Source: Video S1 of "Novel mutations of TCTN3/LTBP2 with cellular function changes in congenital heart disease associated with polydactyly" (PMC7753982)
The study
The authors sequenced the exome of a child with complex congenital heart disease and extra digits, used CRISPR/Cas9 to put point variants of LTBP2 (c.2206G>A) or TCTN3 (c.1268G>A) separately into human pluripotent stem cells (line WA26), and differentiated these and wild-type cells into cardiomyocytes with a commercial kit.

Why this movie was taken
It belongs to the comparison of contraction in the differentiating cultures, assessed on days 9, 11 and 13. The text cites Videos S1 and S2 together for day 9, wild type and LTBP2 variant. Which of the two genotypes is shown here is not stated, and nothing in the frames labels it. It is a single panel that looks like ordinary transmitted light; no fluorescent marker is described, and the yellow-brown tint is not a reporter. The black bands above and below are borders. Frame interval, playback speed and scale are not given; many frames are duplicates.

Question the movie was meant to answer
Does the culture move at this stage and, if so, where, how often, how regularly and how far?

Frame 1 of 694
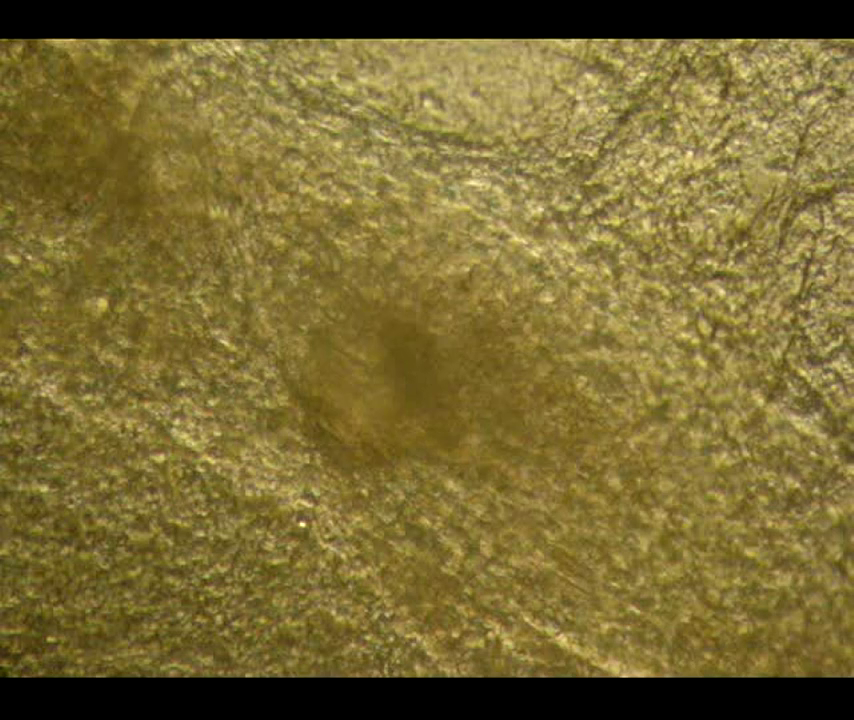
The culture is a dense sheet of human pluripotent stem cell derivatives on day 9 of cardiac differentiation, about when spontaneous beating commonly starts with such protocols. In other work, immature cardiomyocytes depolarise on their own through pacemaker currents and calcium cycling. Calcium entering through L-type channels triggers release from the sarcoplasmic reticulum and lets myosin pull on actin, and calcium removal relaxes the cell. Gap junctions pass the excitation on, so a coupled patch shortens together and drags on its neighbours through adhesions and matrix.

LTBP2 is a secreted matrix protein associated with fibrillin microfibrils, so a variant could plausibly affect differentiation or how force is transmitted. The genotype here is unknown, so the movie can only show whether, where and how regularly this culture moves.

At this moment the cells are confluent and packed unevenly. They have probably piled into thick mounds at the centre and in one corner, where light passes poorly and cell outlines blur, while a smoother, thinner area lies beyond a curved band of tissue. Oblique ridges running past the central mound suggest aligned or tensioned cells. Without a marker, cardiomyocytes cannot be told from other cell types, and one still frame cannot show whether any are contracting.

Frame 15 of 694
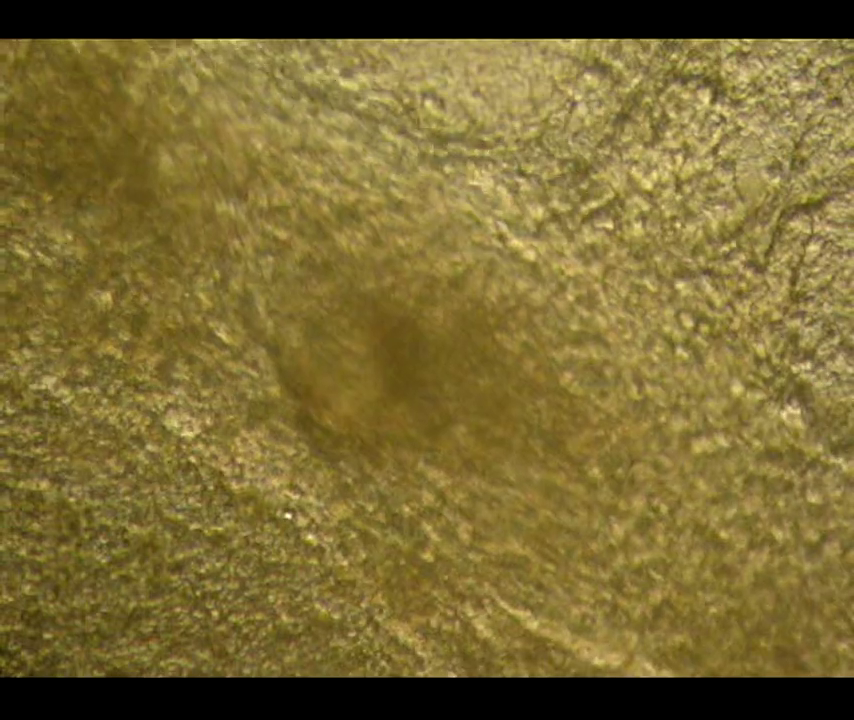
The culture contracts: after staying almost still through frame 5, the tissue is pulled abruptly between frames 7 and 9, peaks by about frame 11, then has partly recoiled by frame 15. The central mound jerks obliquely toward the corner by about 4% of the field's width, and cells on its far side smear along the same axis. The corner mound moves the same way, slightly earlier and further, while the sheet beyond the opposite flank stays sharper and moves much less. This uneven displacement argues against a bumped dish or stage.

The pull probably comes from electrically coupled cardiomyocytes releasing calcium and shortening almost together, perhaps in or beyond the corner mound, since displacement is largest there. The slower return would fit calcium reuptake, cross-bridge detachment and elastic recoil of cells and matrix. By frame 15 the corner mound is almost back where it began, whereas the central mound still holds about a third of its displacement, so the two lie closer together than at the start. Regions are therefore not in step; staggered activation or passive rebound could each explain this.

Moving cells need not be contracting, since non-muscle neighbours can be dragged. The motion therefore does not locate the pacemaker, and one event gives no rate or rhythm.

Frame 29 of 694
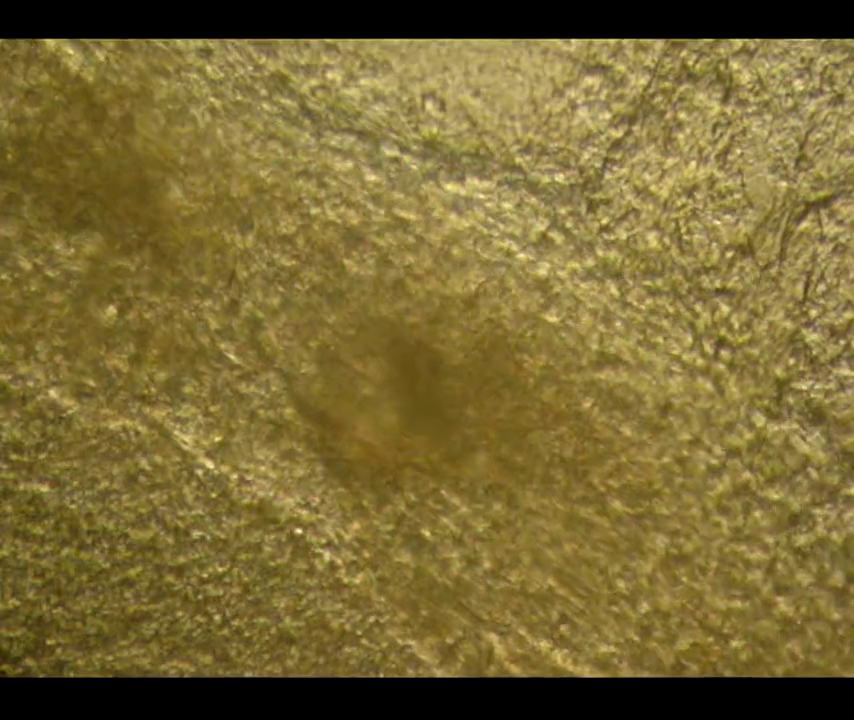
The culture relaxes and overshoots: the tissue slides back from the pull, passes its frame 1 position and carries on to the other side. The central mound crosses that position at about frame 17, and by frames 25 to 29 it lies nearly half the size of the pull beyond it. The corner mound leads this recoil, the central mound follows, and cells on its far flank are last, still moving outward up to about frame 29.

The first part fits cardiomyocytes pumping calcium back into the sarcoplasmic reticulum and out of the cell, so that cross-bridges detach and stretched cells and matrix recoil. Crossing the starting position needs something more, because a heavily damped sheet should simply slow to a stop there. Probably other cardiomyocytes shorten a little later and draw the tissue the opposite way while the corner side relaxes. The tissue between the mounds is squeezed over these frames, which fits either active shortening there or compression by the returning corner mound. The frames show only the mechanical result, not calcium.

The smooth thin area beyond the curved band barely shifts, so it is either well anchored or weakly pulled. With one contraction so far, rhythm remains unknown.

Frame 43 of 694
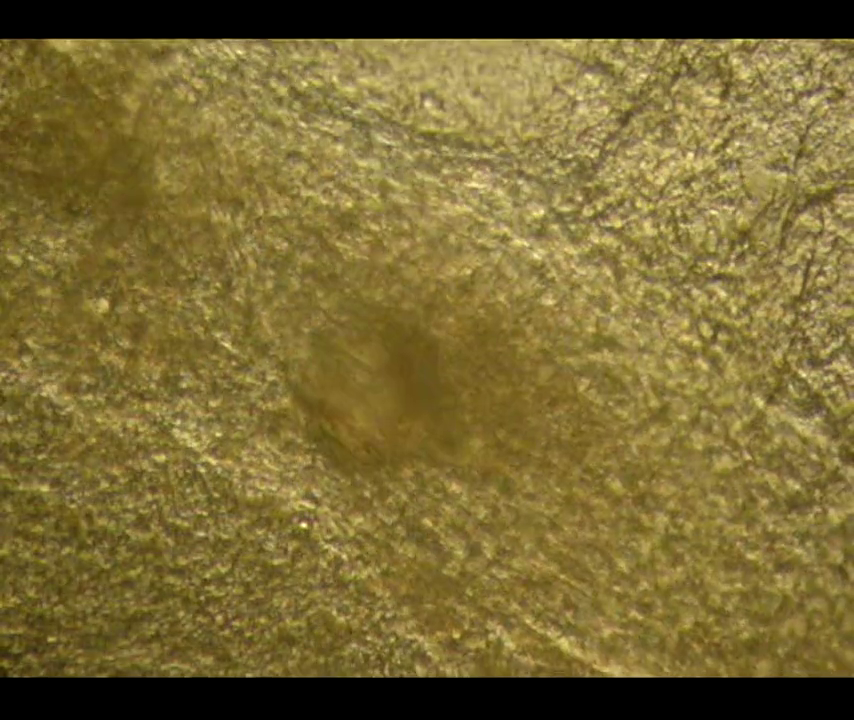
The culture drifts back from its overshoot, and no second contraction occurs. The tissue turns around frames 27 to 29 and glides toward the corner in one smooth movement, fastest at about frames 37 to 41. By frame 43 the central mound has lost about three quarters of the overshoot and nears its frame 1 position. The far flank follows the same course, and the corner mound, which had overshot furthest, travels furthest now, so the gap between the mounds reopens. The smooth thin area again barely moves.

This glide is several times slower than the pull and also slower than the recoil, so it does not look like a fresh twitch. If later-contracting cardiomyocytes had drawn the tissue outward, this would be their relaxation: calcium falls, cross-bridges detach and the stretched sheet returns toward rest. A passive, viscous return after some other outward force would look much the same.

The contraction has thus produced a pull, an overshoot and a slow return. With only one onset so far, regularity cannot be judged, and the unknown frame timing prevents any rate.

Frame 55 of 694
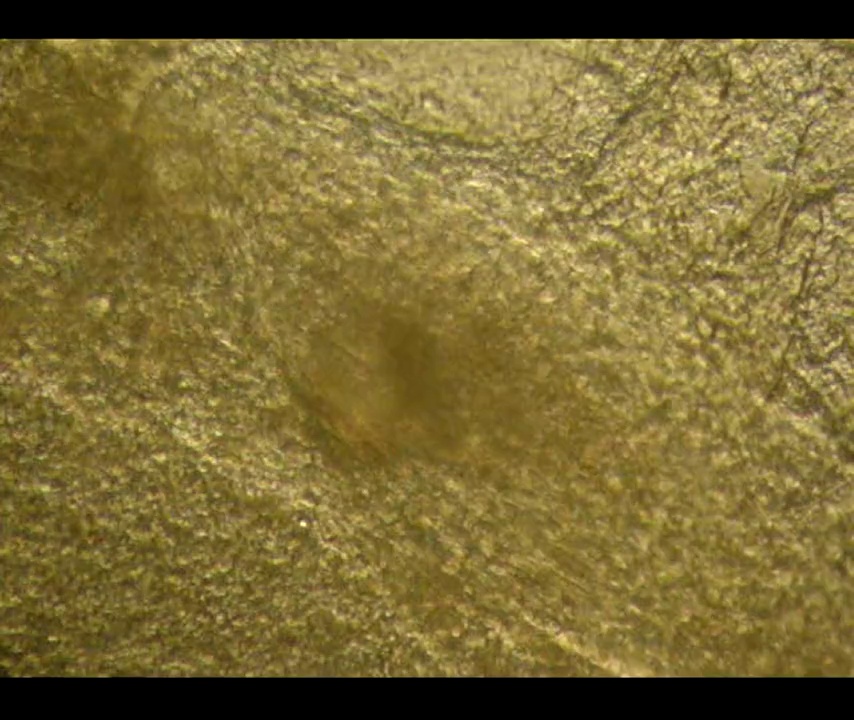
The culture finishes its slow return and comes to rest. The central mound and far flank cover the last small part of the glide by about frame 49, then stay within a fraction of a cell's width through frame 55. They stop almost exactly where they were at frame 1, so this is the tissue's resting position and the sheet has not slipped on its adhesions.

The quiet suggests that cardiomyocytes on both sides have relaxed and that the pull and overshoot belong to one contraction cycle. Diastolic calcium is presumably low while pacemaker currents slowly depolarise the cells toward the next beat, but the frames report neither.

Fine creases look crisper at frame 53. They sharpen in a single step across the whole field, including the opposite flank, while nothing moves, so this is more likely a refresh of the video image than thickening or tension in the tissue. Only one contraction has occurred, and rhythm is still unknown.

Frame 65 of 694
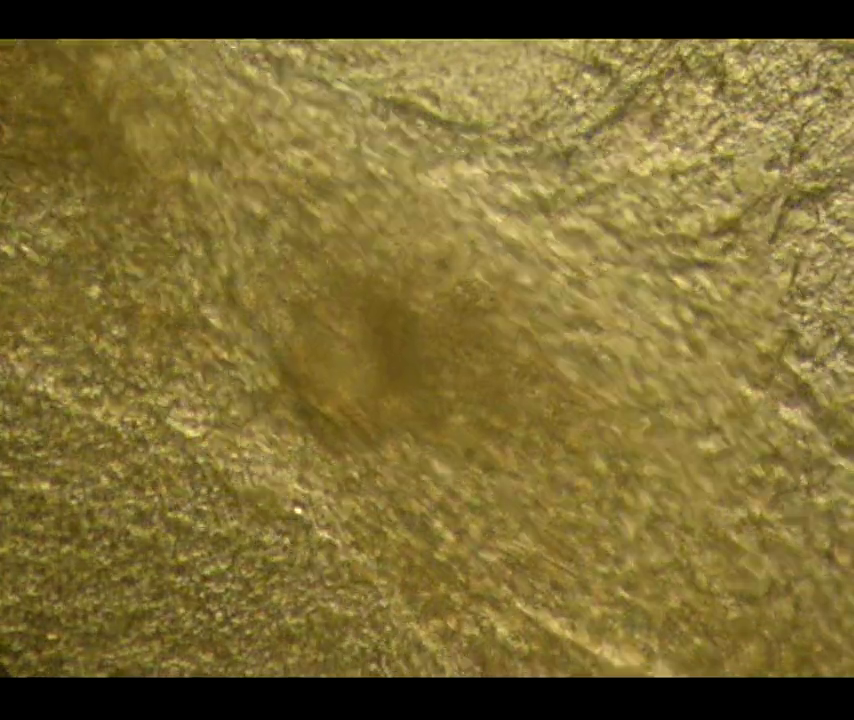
The culture contracts again: after staying nearly still through frame 60, tissue around the central mound begins to smear by frame 63 and is pulled strongly toward the corner by frame 65. The same oblique direction and abrupt onset as the first contraction suggest that the same coupled cardiomyocytes have fired again, releasing calcium and shortening together. No recoil is visible yet.

The pull is uneven. Cells between the central mound and the curved band blur most and the band itself shifts, whereas the sheet on the mound's opposite side stays sharper and moves less. The corner mound has moved about half as far again as the central one, so tissue between them is being stretched rather than shortened at this moment. The band yields to the pull, but cells there could be contracting or merely dragged.

The two contractions start about 55 frames apart, and the tissue had rested for roughly the last dozen of those. One interval still cannot show regularity.

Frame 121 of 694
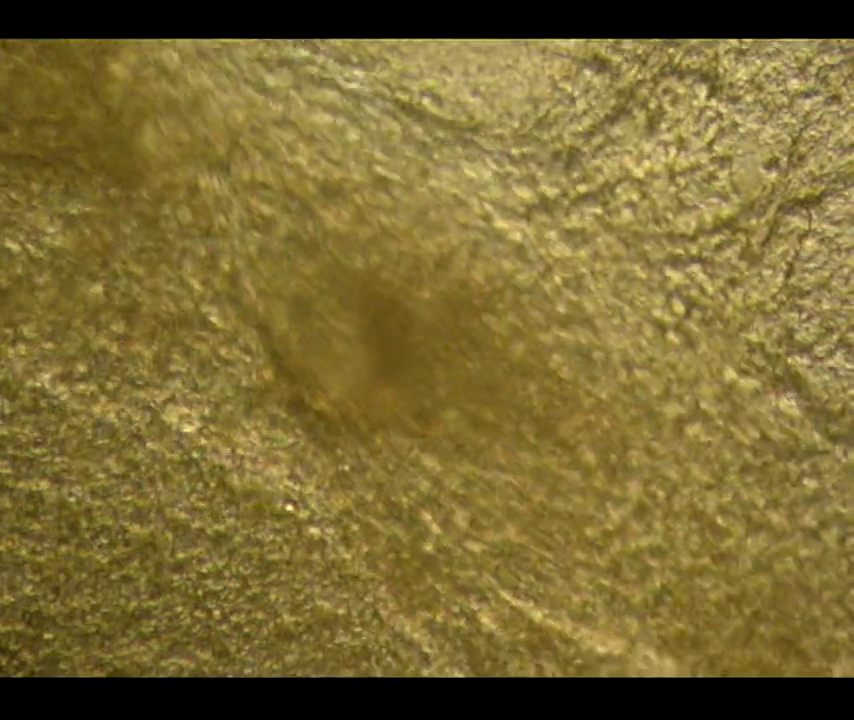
The culture completes its second beat and makes a third. The central mound recoils from the frame 65 pull, passes its resting position near frame 75 and reaches the far end of the overshoot at about frame 85. It then glides back smoothly, is almost at rest by 103 to 105 and stays there until tissue is drawn abruptly toward the corner from about frame 113. That pull peaks near 119, and by 121 the recoil has begun, with the corner mound ahead of the central one.

The pull, overshoot and slow return repeat the first cycle closely, so the overshoot is part of each beat rather than slippage. A fixed sequence would produce this if cardiomyocytes toward the corner shorten first and others, activated later, draw the tissue back past rest. Passive viscous rebound alone explains it less well, since it should not cross the resting position.

The three onsets are about 55 and 52 frames apart, so pacing is roughly regular so far, as expected if one spontaneous source repeatedly excites the same coupled cells.

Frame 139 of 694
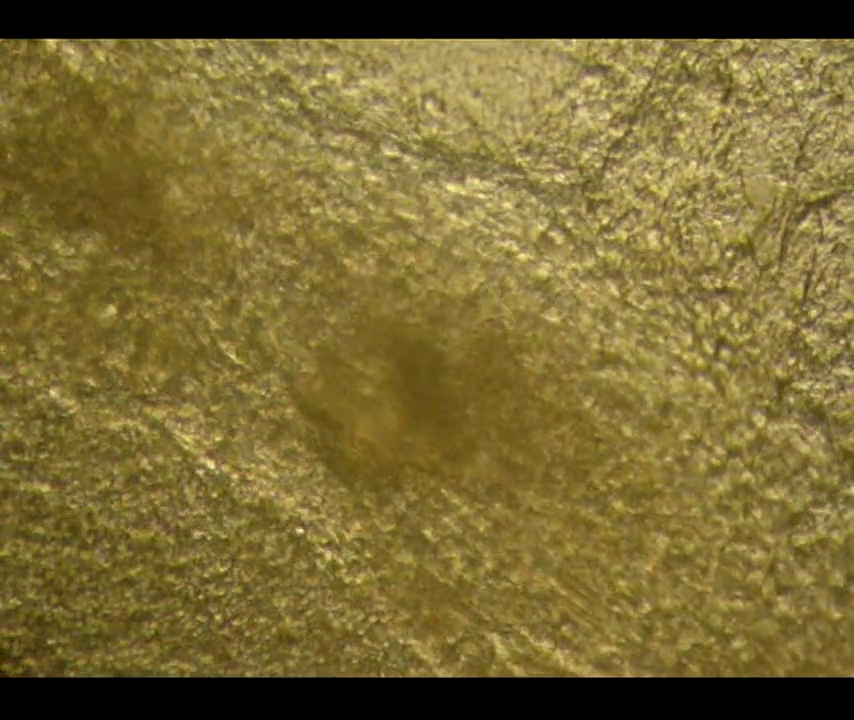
The culture relaxes from its third pull and overshoots its resting position again. The corner mound crosses that position by about frame 125, the central mound near 127 and far-flank cells a few frames later. The central mound reaches the far end at about 137, nearly half the size of the pull beyond rest, and is just turning back by 139. No new contraction starts.

The timing and size match the earlier cycles, so relaxation and overshoot look alike from beat to beat. Consistent calcium clearance in the cardiomyocytes that pulled first, followed by later shortening elsewhere, could explain this; elastic recoil of the matrix probably adds to the return.

The movement is graded. The mounds and far flank travel furthest, while the bright point on the opposite flank moves about half as far along the axis and also swings sideways, away from the central mound. The curved band and the creased tissue near it return noticeably, so they are loaded too, probably passively, whereas the smooth thin area further out still hardly moves.

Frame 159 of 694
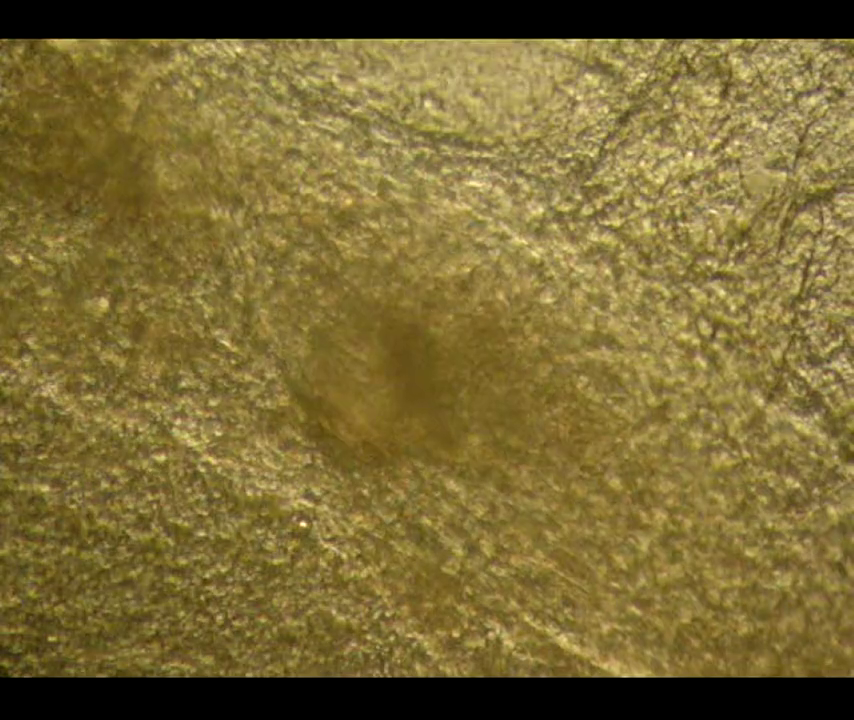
The culture returns from its overshoot to rest. The tissue is already gliding toward the corner by frames 141 to 143, moves fastest at about 145 to 151 and has almost stopped by 157 to 159. The central mound ends within a pixel or so of where it lay before the last pull. The corner mound, which overshot furthest, travels furthest, so the squeezed tissue between the mounds lengthens again.

This is the third such return, and it begins at about the same delay after the pull each time. Because it is smooth, slow and ends at the resting position, it probably reflects cardiomyocytes releasing an outward pull rather than a second group starting to shorten. A weak alternate beat is unlikely, since the tissue does not recoil from its end point.

The bright point on the opposite flank, which had swung away from the central mound, comes back as well. Its looped path suggests that differently placed cells load the sheet in sequence, although unevenly anchored tissue could also bend the path.

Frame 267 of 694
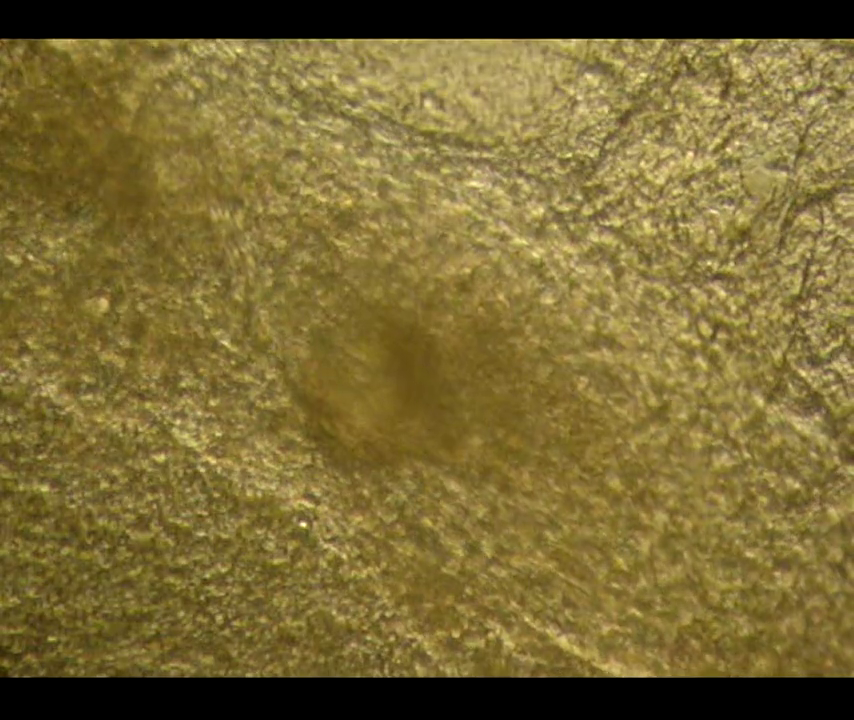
The culture keeps the same beat through two more cycles. Pulls toward the corner begin at about frames 170 and 225, 56 and 55 frames after the ones before, which suggests one stable pacemaking source. In the second of these the cells lie still from about 211 to 221, are drawn toward the corner by 229 to 231, pass back through rest and reach the far end of the overshoot near 247. They then glide back and are almost at rest by 265 to 267.

The recoil again runs in order: the corner mound crosses its resting position first, then the central mound, then the far flank, with the bright point on the opposite flank later still. Such an order would fit a contraction and relaxation sequence passing across the sheet, perhaps through slow conduction, though differences in calcium removal or anchorage could also produce it.

Frames 159 and 267 show nearly identical tissue positions at the end of the return, so the tissue comes back to the same rest each time, without permanent slippage.

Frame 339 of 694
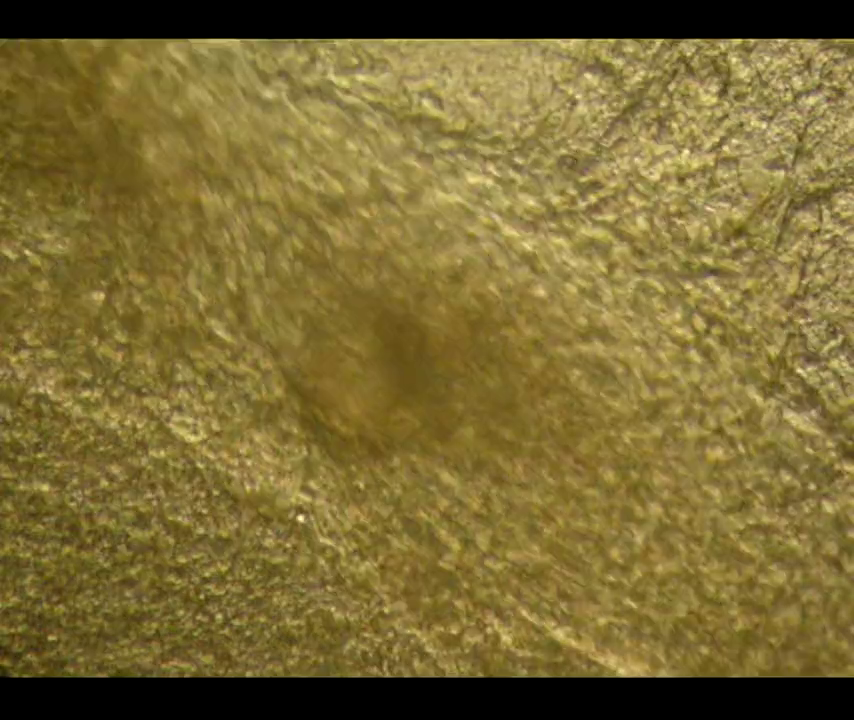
The culture completes another cycle and starts the next. Its cells rest until about frame 279, are pulled toward the corner from about 281 and peak near 285. By 291 the corner mound is already back past its resting position while the central one is still returning. Both reach full overshoot by about 303, then glide back and are at rest by roughly 323. By 339 a new pull, begun near 337, is smearing cells between the two mounds and along the far flank, while the sheet on the opposite flank stays sharp.

Six cycles now fit between the first onset and this one, averaging 55 frames and ranging from 52 to 56, so pacing is steady, as expected if one spontaneous source keeps exciting the same coupled cardiomyocytes.

The position reached after the return lasts unchanged until the next pull, so it is the resting state. The excursion beyond it probably reflects opposing cardiomyocytes contracting later than those toward the corner. Without calcium or voltage signals, this remains inference.

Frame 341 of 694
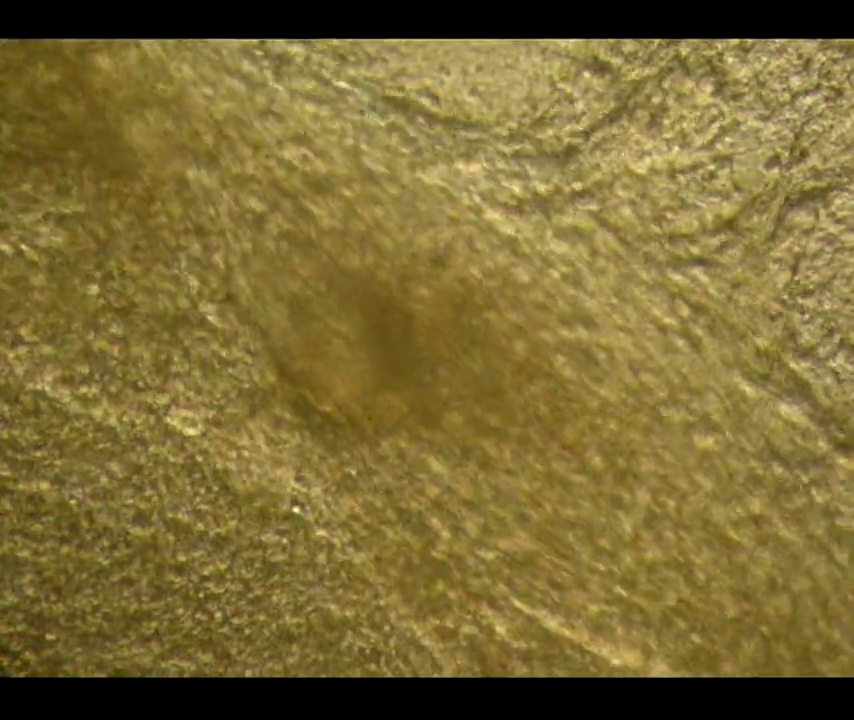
The culture is still in the shortening phase of the beat that began near frame 337. The central mound is pulled much further toward the corner between frames 339 and 341, bringing it close to the displacement at which earlier pulls peaked. No recoil is visible.

The corner mound has moved further than the central one, by nearly half as much again, so the gap between them widens and the tissue there is stretched rather than shortened. The first shortening therefore probably lies in or beyond the corner mound, with the central mound and far flank drawn after it through gap-junction-coupled cells, adhesions and matrix. Cells around the central mound may also be activated by now, but this frame cannot separate that from dragging.

On the opposite flank the bright point follows by about half as far as the central mound and the sheet further out by much less. The curved band and creased tissue shift too, while the smooth thin area scarcely moves. This supports mechanical loading of the band, probably passive; local contraction cannot be excluded.

